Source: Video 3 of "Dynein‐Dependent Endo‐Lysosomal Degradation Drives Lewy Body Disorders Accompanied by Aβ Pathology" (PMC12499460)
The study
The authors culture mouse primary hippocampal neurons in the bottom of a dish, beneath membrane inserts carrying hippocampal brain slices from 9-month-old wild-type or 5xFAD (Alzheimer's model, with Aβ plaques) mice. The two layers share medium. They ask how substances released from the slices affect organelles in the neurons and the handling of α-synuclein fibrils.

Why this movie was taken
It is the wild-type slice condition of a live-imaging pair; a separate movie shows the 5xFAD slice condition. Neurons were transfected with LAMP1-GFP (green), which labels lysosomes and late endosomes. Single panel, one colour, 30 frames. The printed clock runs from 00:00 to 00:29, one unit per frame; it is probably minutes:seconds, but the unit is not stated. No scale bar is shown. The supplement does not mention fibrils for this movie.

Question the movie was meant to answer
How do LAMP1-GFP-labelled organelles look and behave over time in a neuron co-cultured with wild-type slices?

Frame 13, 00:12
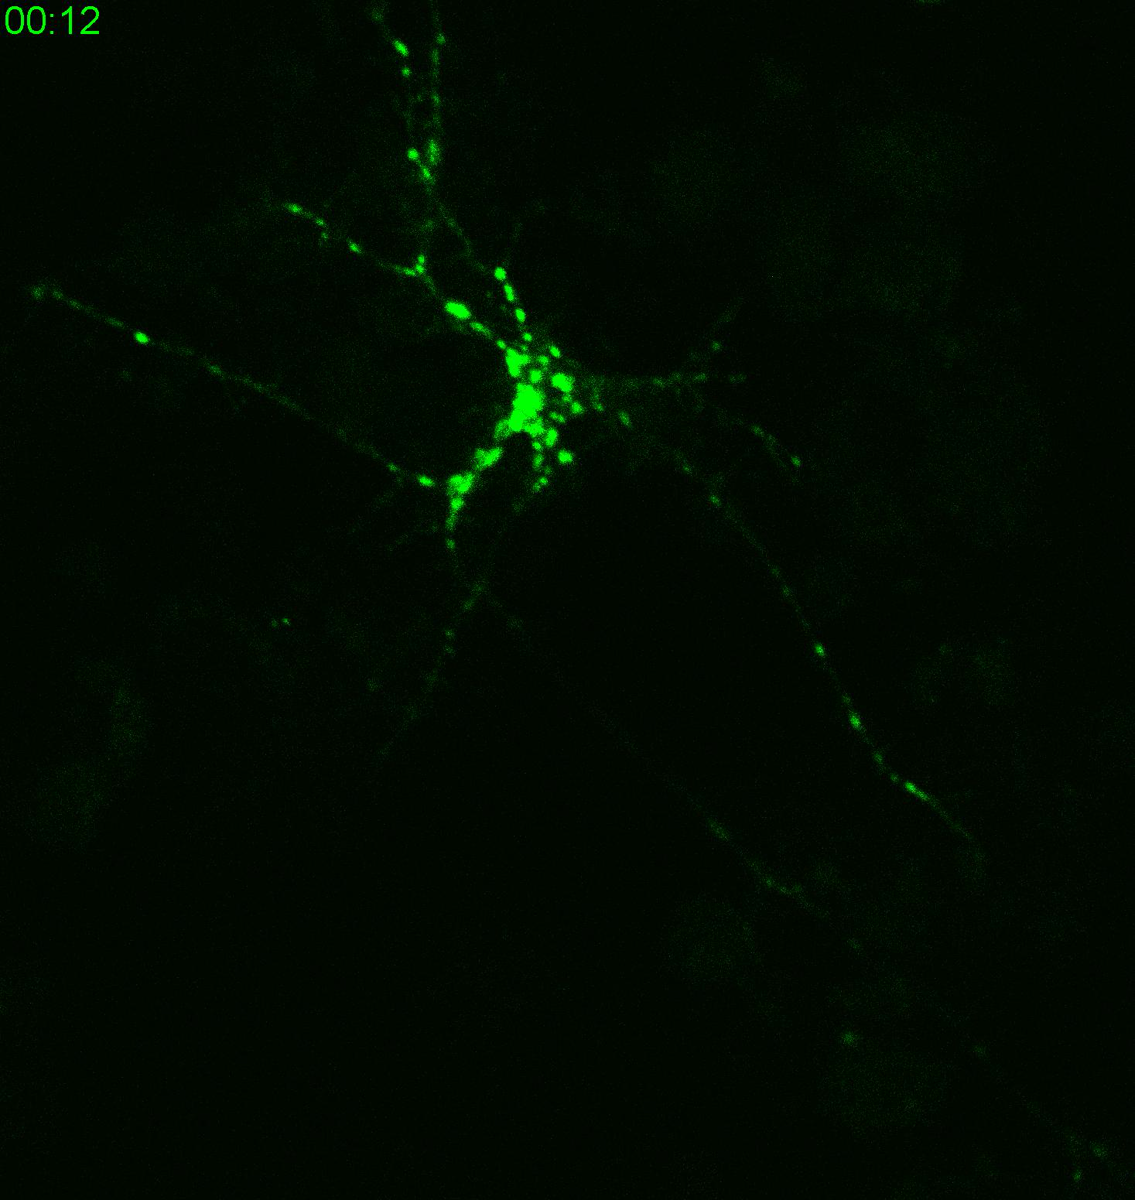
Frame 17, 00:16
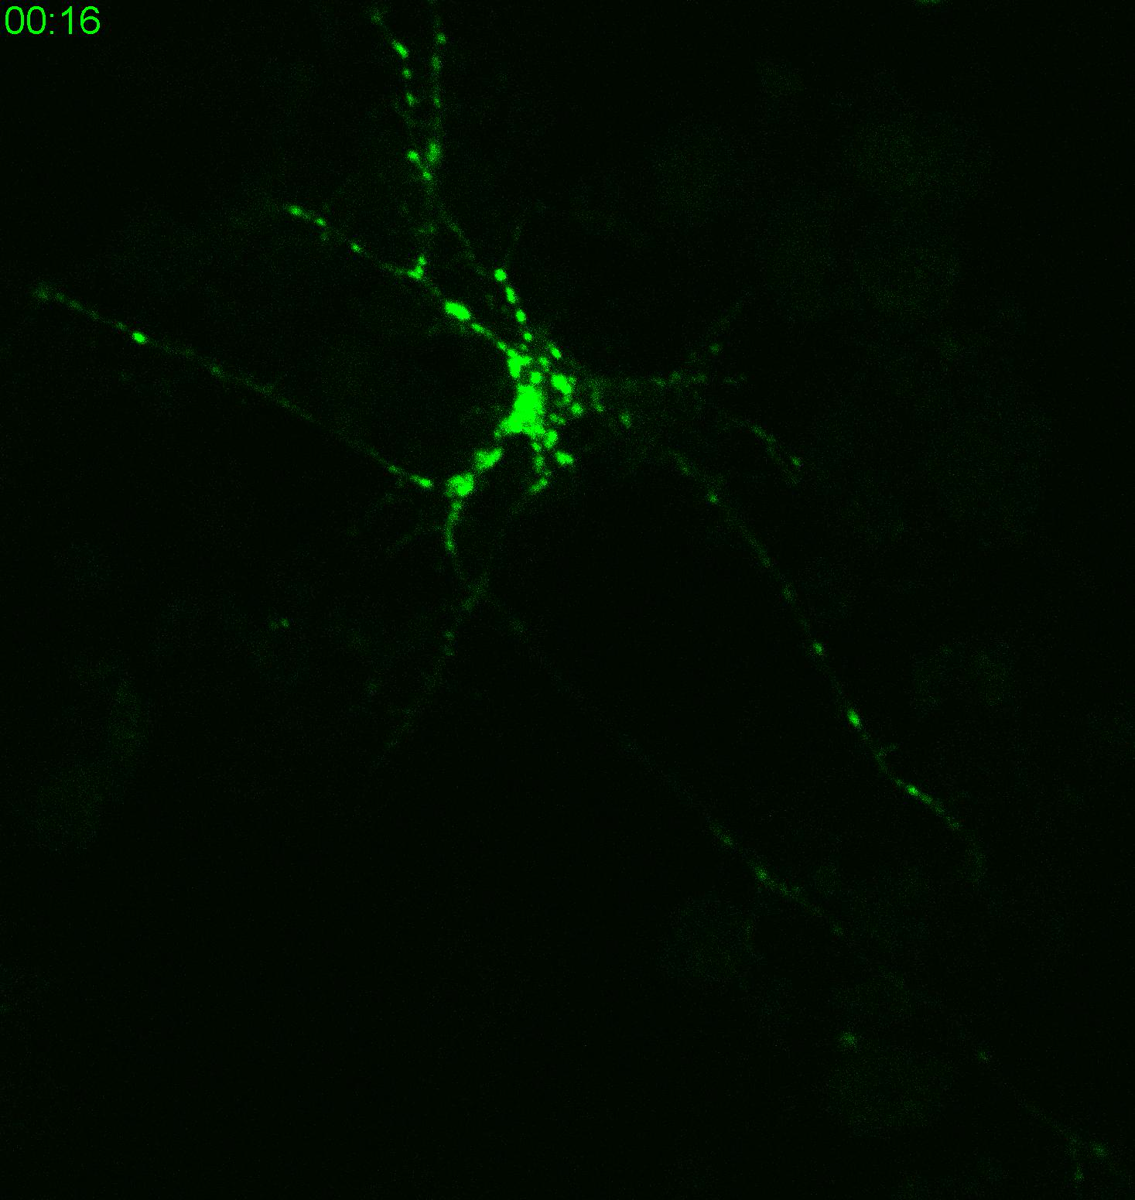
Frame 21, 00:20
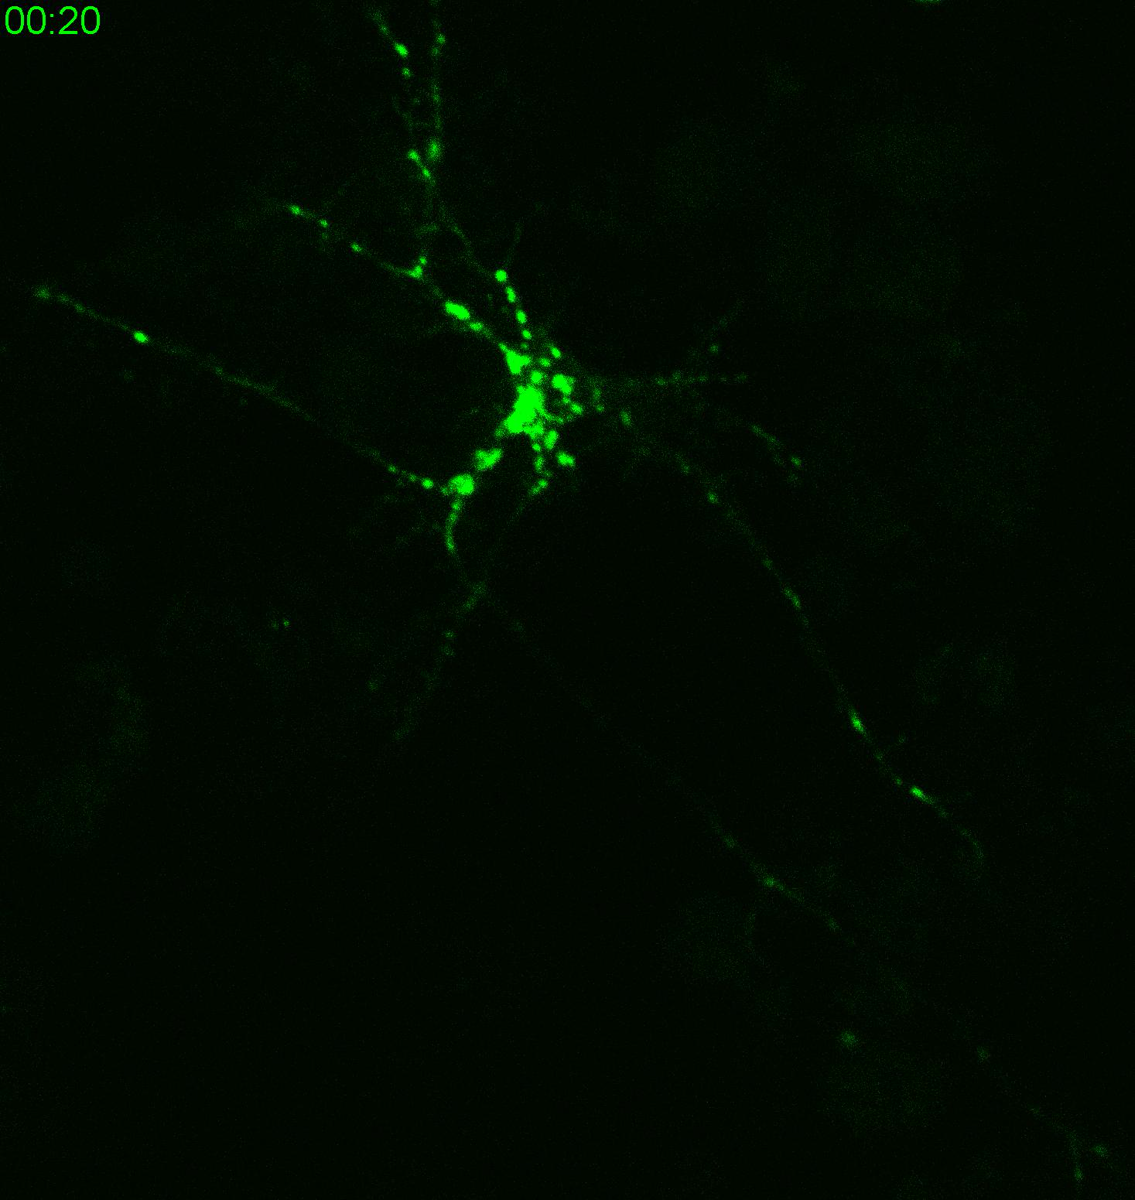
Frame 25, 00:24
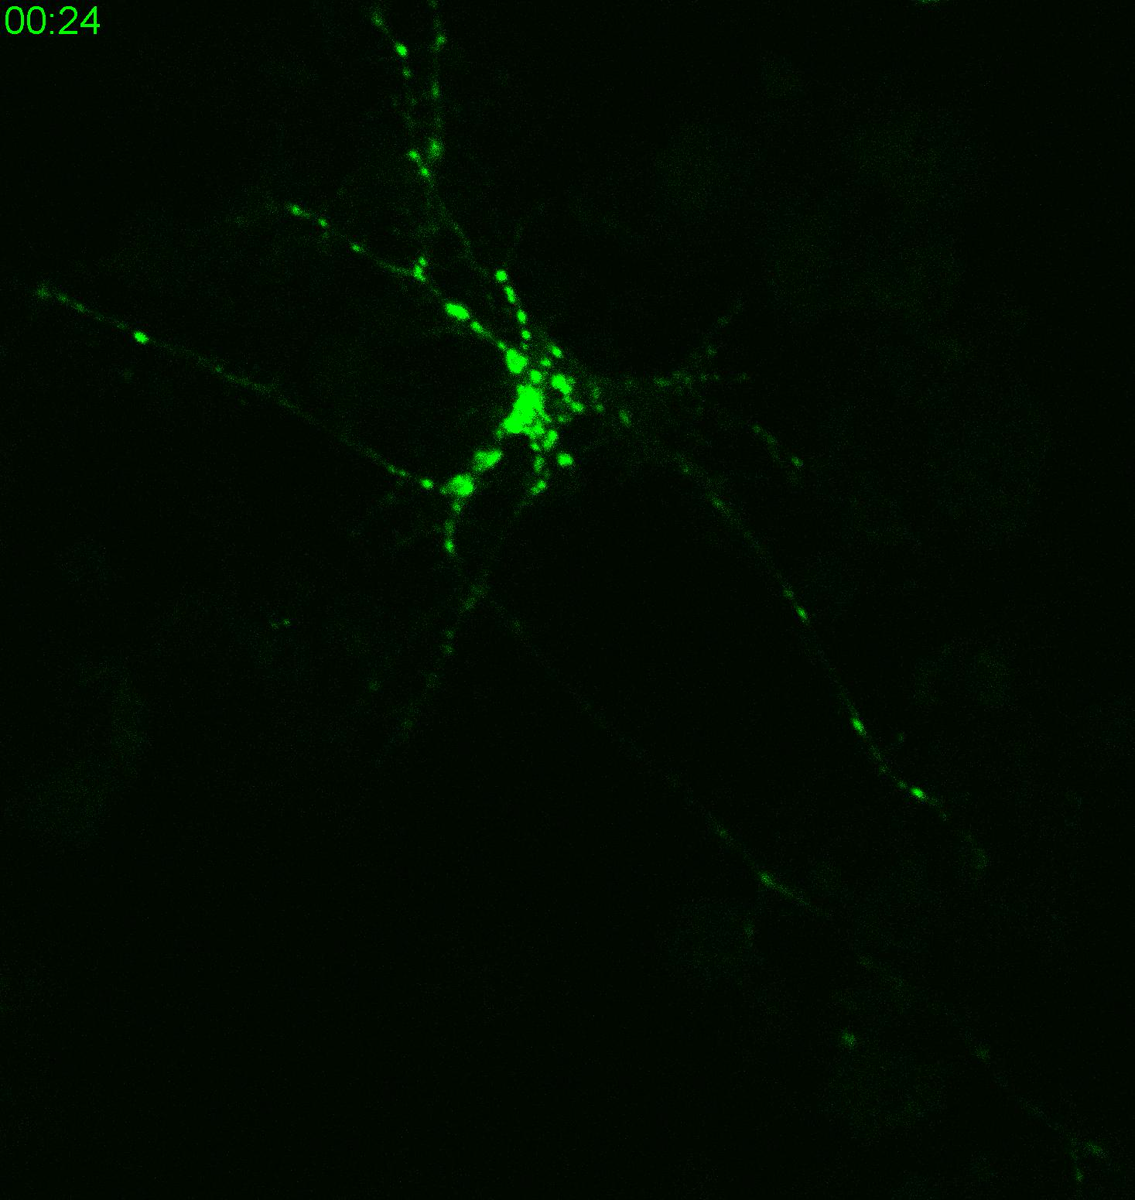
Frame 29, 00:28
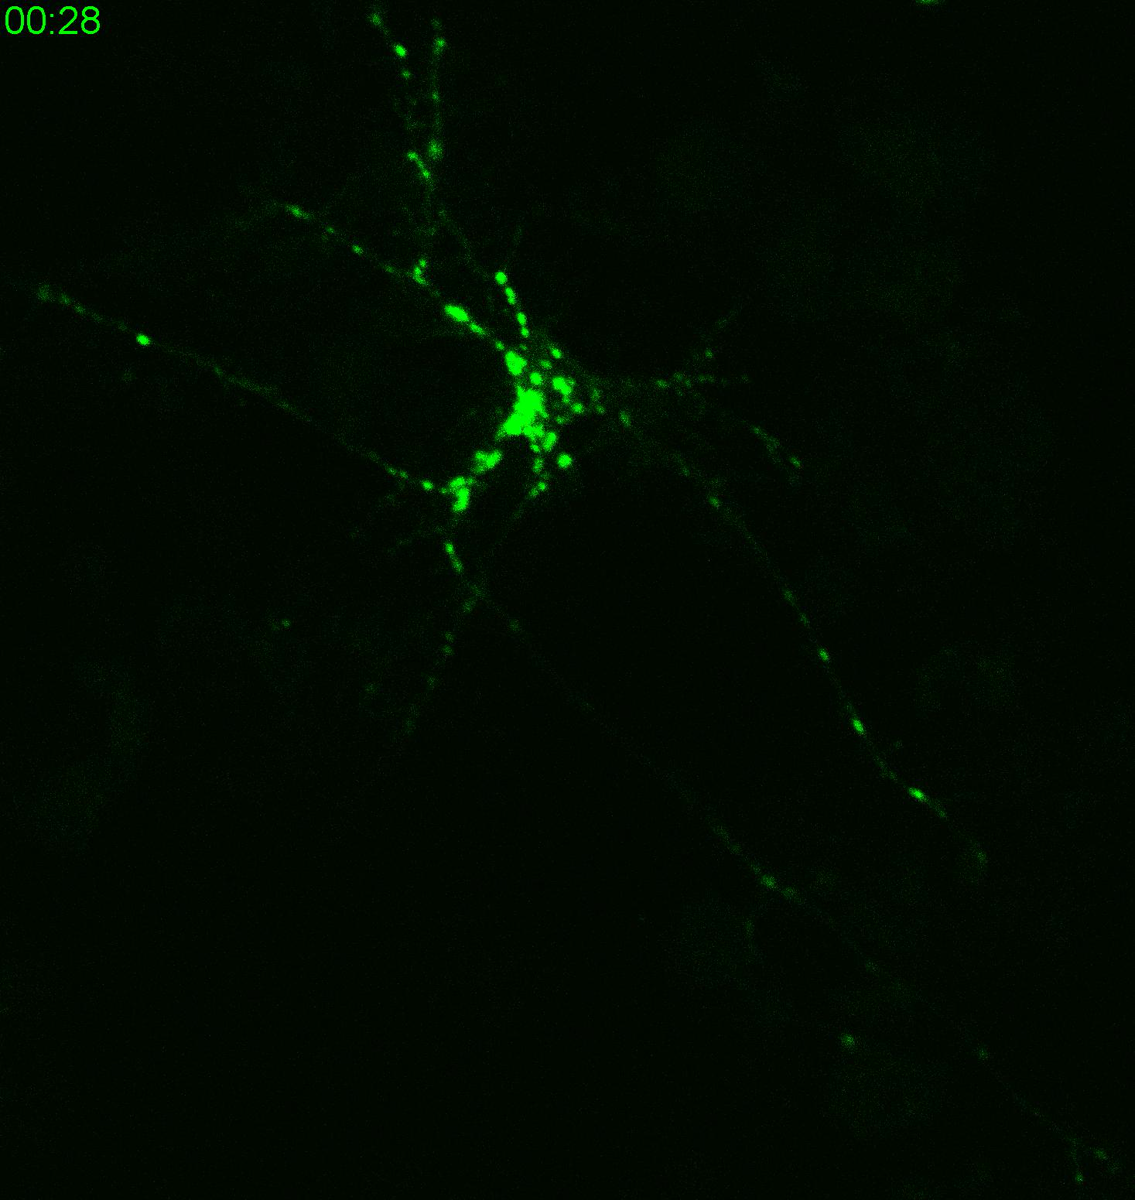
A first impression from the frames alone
LAMP1 membrane leaves the branch-point cluster as a streak, loses its connection and ends as a separate rod farther out. Seen: the body at the mouth lengthens from about 00:11 and reads as one continuous streak with a small stationary organelle by 00:15. The signal then gathers outward from 00:22, and a rod lies apart from the cluster by 00:27-00:29. The earlier notes found that signal lost at the mouth roughly matched signal gained at the outer body. Known: work in cultured hippocampal neurons describes a pre-axonal region where ER contacts and kinesin-1 help large lysosomes divide and enter the axon. Inference: if this neurite is the axon, the cluster may be such a gate, with a slow tubulation and scission event feeding it. Packed organelles sliding out in file would look alike. The step is much slower than the single-organelle runs elsewhere in the same cell, so it may be a separate entry process.

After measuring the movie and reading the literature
Lysosome cluster sends out a piece that stops
In one neuron, lysosome-marker signal stretches out of a clump at a branch point, splits and stops beside a lysosome already parked there; the movie cannot say whether the stretched signal was several organelles in a row or beads joined by a tube.

Three tests would decide the first reader's account: membrane continuity along the streak, an axon marker, and a motor or ER perturbation. None can be run on this movie. What remains is one event at one neurite mouth in one cell.

That event is real. Lysosomes gather where neurites branch, and here the leg of such a clump lengthens from about frame 11 and meets a parked organelle at frame 16. Gap signal rises about three-fold and returns to baseline by frames 28-30, while the outer window gains about four-fold. After bleach correction, signal beyond the innermost bead is 25,623 before and 25,746 after separation, and the rod alone holds 22,695. Drift, saturation and frame averaging do not explain this.

Its nature is not settled. The streak is beaded, with three peaks that persist and exceed what a uniform streak would give. A uniform tubule and three isolated beads both fit badly. Three beads joined by a bridge and five separate beads fit equally well, so a beaded tubule that divides and organelles in file remain open. I favour the file, at about 58% against 33%, because a discrete body moves out as a unit while the innermost bead is taken back, and the rod contains the organelle that was always there.

The step is not confined to this neurite. In the left neurite of the same cell a bead leaves a bright bead, creeps outward at about 2 px per frame and stops near another parked one; that makes two slow separations in four paths plotted. The thin neurite also carries an inbound particle at about 25 px per frame, which may supply part of the lengthening at frame 12. Of three other movies opened, one, the LysoTracker WT culture, shows a streak resolving into two beads that part; two do not.

The axonal gate is untested. No marker names the axon, the published gate is a somatic region, and the rod had not moved on when the movie ended. The nearest paper opened, PMC8302662, already reports LAMP1-GFP lysosome fission, including budding from tubular lysosomes, in hippocampal somata; stalling of dendritic lysosomes is also known. What is left is the site and the stop beside a parked organelle.

The source paper's text and legends do not describe the event. Main Figs 1-5 do not show it. Fig S7, the one relevant figure, could not be displayed.

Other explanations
1. LAMP1 tubule with beads on it, then scission: about 33%. For: bridge model ties with five beads; middle signal about 500 against a baseline near 100; valley fades gradually over f22-26. Against: a featureless tubule is rejected. Not excluded.
2. Axonal gate, or an entry process separate from ordinary traffic: about 4% as stated, overlapping with 1 on membrane mechanism. For: the neurite is long and thin. Against: no axon marker; the published pre-axonal region is somatic; two-way traffic; a slow separation also occurs in the left neurite; the rod had not travelled on by the last frame.
3. Arrival of the inbound particle as a contributor: at f9 the outer window gains about 3,500, at f10 the punctum gains about 2,900, at f12 it loses about 2,700 while the gap gains about 4,700 and the mouth loses about 3,100. It may explain part of the lengthening at f12, not the final rod. As sole cause: about 3%.
4. Drift, focus, saturation, averaging or bleaching: about 2%.

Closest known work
Nearest: PMC8302662 (opened in passages). Cultured hippocampal neurons, DIV7, LAMP1-GFP, imaged every 1 s for 300 s. It reports frequent fission and fusion in control somata, including budding from the tubular domain of a tubular lysosome; tubules that elongate and retract when ER tubules are disrupted; and fission plus kinesin-1 entry at a somatic pre-axonal region. Same: label, stretching, separation. Differs: axon marked, ER and motors tested; here a branch cluster, no markers. Left as new: only the site and the stop beside a parked organelle, in one cell.
PMC6669925 (opened): LAMP1 organelles move both ways in dendrites and stall at actin patches. Explains halting at fixed sites; no splitting streak in the passages read.
PMC5412567 (opened): spastin and ER contacts in endosomal tubule fission.
PMC13734103 (opened): KIF1A-driven lysosome entry at the axon initial segment; no streak in the passages read.
PMC12459091 (abstract only): LRRK2-driven lysosomal tubules.

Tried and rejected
Not possible here: membrane continuity, axon marker, motor or ER perturbation. Uniform tubule and three isolated beads: both rejected; five beads against beads plus bridge: undecided. The BIC uses an assumed effective sample of one third of the pixels, so a small difference means nothing. NNLS deconvolution is only a guide, since it gives spikes even for a continuous line. Physical speeds: no pixel size and an unstated clock unit. Video 5's last frame carries a red ghost of frame 1 (r=0.26), so it was not used. 5xFAD comparison is one cell each (fractional change at lag 5: 0.19 WT, 0.10 5xFAD) and does not test this event.

